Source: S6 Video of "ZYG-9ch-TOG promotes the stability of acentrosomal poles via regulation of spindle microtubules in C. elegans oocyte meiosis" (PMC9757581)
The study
The authors use auxin-inducible degradation to remove ZYG-9 quickly from C. elegans oocytes, whose meiotic spindles have no centrosomes, and examine the spindle and its poles.

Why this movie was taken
It is an auxin-treated example, to be compared with oocytes in control medium. The oocyte is arrested in Metaphase I by emb-30(RNAi) and was dissected into medium with 100 µM auxin, which triggers degradation of degron-tagged ZYG-9, then mounted for imaging immediately. It expresses GFP::ASPM-1 (spindle pole marker), mCherry::tubulin (microtubules) and degron::GFP::ZYG-9, so the GFP channel can also contain some ZYG-9 signal. Left: merge, ASPM-1 green, tubulin magenta. Right: the ASPM-1 (GFP) channel alone, gray. Chromosomes are not labelled. Each frame is a maximum projection of 15 confocal slices 1 µm apart, every 30 s; the clock (min:s) runs from 00:00 to 10:00. Scale bar 5 µm. The spindle is free to rotate during filming.

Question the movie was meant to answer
What happens, if anything, to the poles and shape of an already formed spindle when ZYG-9 is removed, and when?

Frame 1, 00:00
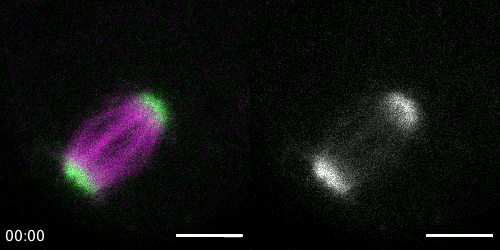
The oocyte holds a finished bipolar Metaphase I spindle, built without centrosomes. In worm oocytes, microtubules nucleate around the chromosomes, and motors and crosslinkers sort them into bundles whose outer ends are gathered into poles. With no centriole to anchor a pole, its integrity depends on proteins that keep microtubule ends focused. ASPM-1, which binds near minus ends and works with dynein, marks those sites. ZYG-9 belongs to the ch-TOG family, whose members elsewhere bind tubulin and promote microtubule growth; the experiment asks whether a completed spindle still needs it. Depleting EMB-30, an APC/C subunit, blocks anaphase, so later shape changes should not be normal anaphase progression.

Here the spindle looks intact. ASPM-1 is concentrated in two opposed caps, roughly 7–8 µm apart and each about 3 µm wide, so the poles are broad but coherent, as is common in this acentrosomal spindle. Tubulin bundles run lengthwise between them, and the darker lanes are probably where the unlabelled chromosomes lie. Auxin exposure began shortly before this frame, so some ZYG-9 probably remains and may contribute to the GFP signal, including the faint haze along the spindle. Falling GFP alone will therefore not prove loss of ASPM-1; its redistribution will be more informative.

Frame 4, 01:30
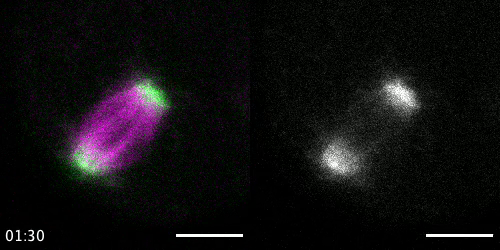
The spindle remains bipolar, with its microtubule ends still gathered at two poles, so the first 90 seconds of filming bring no clear pole failure. ASPM-1 stays in two opposed caps, without fragments or extra foci, and tubulin bundles still link them. The force balance that holds the spindle together therefore seems largely intact, perhaps because enough ZYG-9 remains or because existing bundles outlast its loss for a while; the movie does not measure how much is left.

Two small changes could be early signs. The poles sit nearer each other, about 6.7 µm apart instead of 7.4, with most of the difference appearing in the first 30 seconds. ASPM-1 at the lower pole has also gone from a flat band to a rounder, more diffuse patch. Slight shortening and loosening would fit weakening microtubule support, but the other pole rounded and then flattened again, so tilting of the spindle in projection explains this at least as well.

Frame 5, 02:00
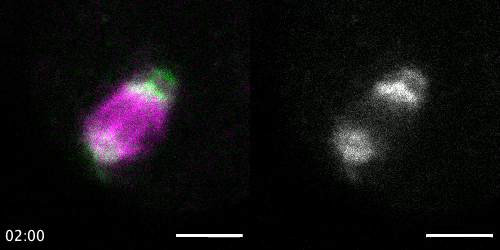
The poles show their first marked reorganisation, while the spindle as a whole stays bipolar. At the upper pole, ASPM-1 is no longer one compact cap: a bright band sits against the microtubule ends, and a fainter arc loops outward where there is little tubulin. At the lower pole, ASPM-1 is more diffuse, overlaps the microtubule mass and trails a faint wisp outward. If this persists, the links that gather microtubule ends may be loosening, letting some pole material separate from the main bundles, probably as ZYG-9 falls.

The spindle also looks shorter and stubbier. Its main ASPM-1 masses are now about 5.3 µm apart, from 6.7 µm 30 seconds ago, and the lengthwise tubulin lanes have blurred. Lost microtubule support could shorten it, but so sudden a change also fits the spindle tilting, which would show a broad pole obliquely as a loop. Movement during the z-stack could add to the distortion, so true shortening is not yet established.

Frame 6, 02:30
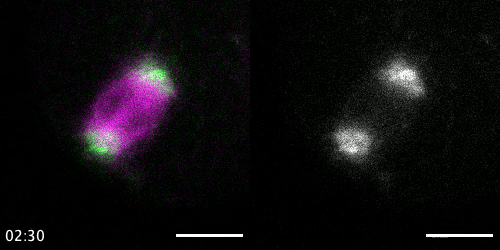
The spindle is still bipolar with both poles gathered, and most of the disturbance seen 30 seconds ago has reversed. The ASPM-1 arc outside the upper pole is gone, the lower pole is again a compact patch about 2.5–3 µm across, and the poles are about 6.3 µm apart, close to the 6.7 µm at 01:30. Microtubule bundles again run lengthwise between them, with a darker lane reappearing, probably a chromosome position. The 02:00 loop and shortening are therefore better explained by tilting or movement during the z-stack than by lasting loss of pole material.

What remains is modest: ASPM-1 at the upper pole is uneven, with a bright focus and a weaker extension down one flank. This could be early loosening of the links between microtubule ends, or a broad pole seen obliquely. Either way, pole-focusing and the bundles joining the poles still hold after 2.5 minutes of filming, although how much ZYG-9 remains is unknown.

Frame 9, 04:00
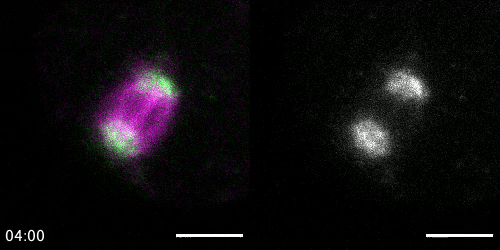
The spindle is still bipolar, but its poles now lie closer together in projection and have stayed so, probably in large part because its long axis is tipping toward or away from the viewer. The ASPM-1 masses go from about 6.2 µm apart to 5.3 µm within 30 seconds, then more slowly to about 4.8 µm, roughly a third less than at the start. Unlike the dip at 02:00, this one lasts.

The microtubule body helps to judge the cause. It has shortened less than the pole spacing, from about 8.2 to 6.3 µm since the start, and has kept its width of a little over 4 µm. A spindle of fixed length tipped by nearly 50° would look just like this, and tipping would also turn the lower pole into the oval seen here, about 3 µm long and overlapping tubulin rather than capping it. Some true shortening could be mixed in, if falling ZYG-9 weakens the microtubules that hold the poles apart, but the projection cannot show it.

Pole focusing has not clearly failed. ASPM-1 remains in one mass at each end, with no detached foci, and lengthwise bundles still flank the darker lanes.

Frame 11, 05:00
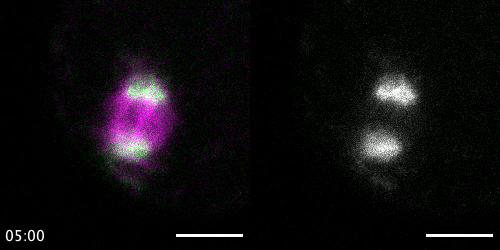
The spindle is still bipolar and is turning: its axis has swung by about 15° in the last 30 seconds, and nearly all of the fall in pole spacing, from about 4.8 to 4.2 µm, comes with that swing. The microtubule body itself barely shortens over this minute, staying near 6 µm long and a little over 4 µm wide, so rotation out of the image plane explains the closer poles better than microtubule loss does. The lengthwise bundles are less distinct around a central dark area, probably a chromosome position.

The poles still change shape. The lower one goes from an oval to a slightly flatter band, which pure tilt would not predict, but the difference is only a few tenths of a micrometre. The upper one tightened into a crescent, then became an uneven band with a fainter dome outside. Each pole is still one main ASPM-1 mass, so cohesion holds.

ZYG-9 is probably falling meanwhile. GFP in the cytoplasm around the spindle, where ASPM-1 should contribute little, is down by about 40% since the start, while cytoplasmic mCherry::tubulin is down by less than 20%.

Faint curved wisps carrying tubulin and GFP extend beyond both poles. They may be stray microtubules outside the spindle, but weak wisps were present earlier, so they do not establish fragmentation.

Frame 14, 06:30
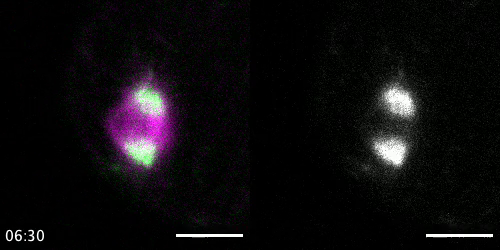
The ASPM-1 poles become compact rather than splitting, while the spindle goes on turning. In projection they close from about 4.2 to 3.7 µm apart, half their starting distance, but the microtubule body shortens little, remaining about 6 µm long. The closer poles are therefore not good evidence that the spindle itself is contracting; its tilt could by now be near 60°.

The upper pole changes from a band about 3 µm wide through a notched patch to a compact oval, and the lower pole becomes a wedge. Both look brighter, so ASPM-1 is not obviously being lost from them. Denser packing could explain this, as could viewing the caps through more of their depth. A steeply tipped broad cap should spread along the spindle axis, so poles this compact suggest that their shape has also changed.

The microtubule array looks lopsided. Tubulin bulges to one side of the pole-to-pole line, while a brighter bundle joins the poles along the other, and the central dark area is less distinct. Bundles in the middle may be bowing outward as ZYG-9 falls, but an oblique view of a round bundle array could look the same.

The wisps beyond the lower pole changed shape and faded, which argues against progressive fragmentation there.

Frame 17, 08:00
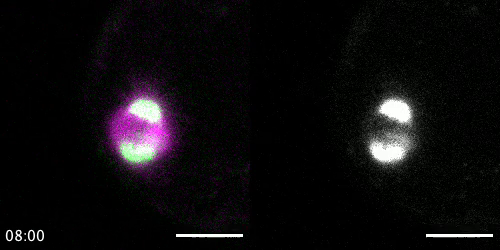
The spindle now presents a compact, nearly round outline with two separate ASPM-1 poles, probably because it is seen steeply along its axis, though some real compaction may contribute. Pole spacing falls from about 3.7 to 3.2 µm in the first 30 seconds, holds, then reaches about 3 µm. The microtubule body is about 5.2 µm long and 4.3 µm wide, close to what the starting spindle would show if tipped by about 65°, and its one-sided bulge has evened out. In an untreated control oocyte of this study, a spindle that turned end-on also became round and then regained its length, so a rounded outline is not collapse by itself.

The poles remain cohesive: each is a dense dome or band with a fairly sharp inner face. A wide flat cap seen almost end-on should look more disc-like, so tilt alone does not explain everything and the poles may have tightened. They look brighter, perhaps through ASPM-1 packing, though depth and viewing angle could contribute.

At 08:00 a GFP haze spreads inward from one flank of the lower pole over the tubulin, and the pole becomes cupped. Some minus ends may be slipping into the spindle body as ZYG-9 falls, but tilt could also do this, and one frame cannot decide.

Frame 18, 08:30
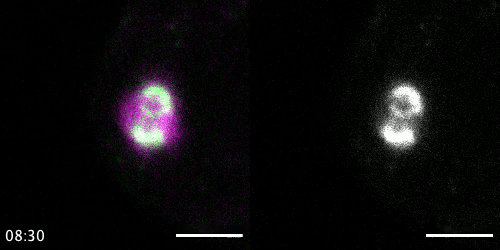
The upper pole has lost its compact form: within 30 seconds its ASPM-1 goes from a filled dome to a ring about 2.5 µm across with a dim centre, bright on its outer side and weaker toward the other pole. Minus ends there may be splaying apart, with ASPM-1 left around a hollow, as the links that focus them fail with falling ZYG-9. A broad pole tipped toward the viewer could also look like a ring, which is a serious alternative in a spindle that has been turning, and the loop at 02:00 reversed within 30 seconds, so persistence matters.

The spindle's outline changes much less: the poles' outer edges are still about 4.5–4.8 µm apart and the tubulin mass is still rounded. This step therefore alters pole organisation more than spindle outline.

The lower pole stays a cupped band, but the haze on its flank has not persisted there, which weakens my suggestion at 08:00 of minus ends slipping inward from that side. GFP of intermediate strength now bridges the poles, which could be ASPM-1 between them or simply the two caps overlapping in projection. The upper pole's less saturated signal could reflect spreading ASPM-1 or a change in depth.

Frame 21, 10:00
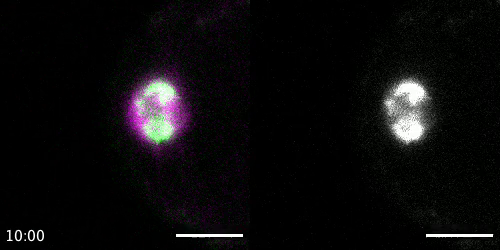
The upper pole is probably losing its cohesion while the spindle's outline stays short and round. Its ASPM-1 ring persists at 09:00, unlike the loop at 02:00, then opens by 09:30 into an outer crescent with a weaker focus on one flank. By 10:00 that focus is brighter, nearly 2 µm from the main mass, with GFP dipping but not vanishing between them. Minus ends there are probably splaying into separate groups as focusing links fail with falling ZYG-9. In other work, temperature-sensitive zyg-9 oocytes also form extra poles when the protein is lost at metaphase (PMC9851561). An uneven pole seen nearly end-on could still look similar.

The lower pole stays in one piece, going from band to wedge to a rounded mass with a slightly dimmer interior. One arm of the upper crescent reaches toward it, and GFP bridges the two poles. Their outer edges remain about 4.4–4.8 µm apart.

Over ten minutes, then, the spindle turned and its projected length fell, and a pole opened only after 08:00. It ends with two main ASPM-1 masses and a smaller focus on one flank. How much of the short, round outline is true compaction stays open, because the spindle never turned back to show its full length.

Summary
This oocyte spindle has no centrosomes, so its shape depends on microtubules that hold the poles apart and on proteins that gather minus ends, marked by ASPM-1, into poles. At 00:00 the spindle was bipolar, with ASPM-1 caps about 7.2 µm apart and lengthwise microtubule bundles between them. A loop at one pole at 02:00 had reversed by 02:30, so it probably reflected tilt or movement. In projection the poles then came closer, to about 4.8 µm at 04:00, 4.2 µm at 05:00 and 3 µm at 08:00. The microtubule body shortened less, from about 8.2 to 5.2 µm, and kept its width of a little over 4 µm, as a turning spindle of fixed length would. ASPM-1 remained in two cohesive masses that became brighter and more compact. Cytoplasmic GFP fell by about half, more than tubulin did, so ZYG-9 was probably being lost. From 08:30 the upper pole opened into a ring, then a crescent, and at 10:00 a separate ASPM-1 focus lay on one flank. The lower pole stayed in one piece. Two main poles remained, and no complete loss of bipolarity was seen.

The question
The movie answers partly. The clearest lasting change during auxin treatment is at one pole, which opens at 08:30 and appears partly split by 10:00. This suggests that ZYG-9 helps keep an already formed pole together, as other work on metaphase oocytes also indicates (PMC9851561). The loss of length is less secure: tilting to about 65–70° would account for most of it, although the sharp, compact poles at 07:00–08:00 suggest some real change. In the study's matching control movie, the poles stay about 7–9 µm apart and neither opens into a ring or sheds a focus. Another control spindle looks round while end-on and then regains its length. In a sibling auxin oocyte without labelled ASPM-1, spindle GFP::ZYG-9 is roughly halved by 03:00, the poles become ragged, and the spindle does not stay short. The timing of ZYG-9 loss here is only approximate, and one oocyte per condition cannot settle the cause.

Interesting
1. Pole opening comes several minutes after ZYG-9 has probably begun to fall. Existing bundles may outlast its loss for a while, or a low threshold must be crossed. Confidence is low to moderate. Measuring pole shape and spacing in 3D across many oocytes, with ZYG-9 in a separate colour, would test this and separate tilt from shortening.

2. ASPM-1 signal brightens at the poles although ZYG-9's share of GFP should fall. Minus ends may pack together or recruit more ASPM-1, but depth and a more end-on view could do the same, and the control's poles also brighten somewhat. Confidence is low. Summed, depth-corrected intensity with unlabelled degron::ZYG-9 would separate these.

3. If part of the shortening is real, its cause is unclear. Dynein pulls inward on this spindle, since removing it lengthens the spindle (PMC8963883), so weaker outward support could let the poles approach. Yet ZYG-9 knockdown has been reported to raise microtubule levels in worm oocytes (PMC9851561), which argues against simple microtubule loss. Normal spindles also shorten at the start of anaphase, so an incomplete emb-30 arrest should be excluded. Confidence is low. Labelled chromosomes, and depleting dynein together with ZYG-9, would help.

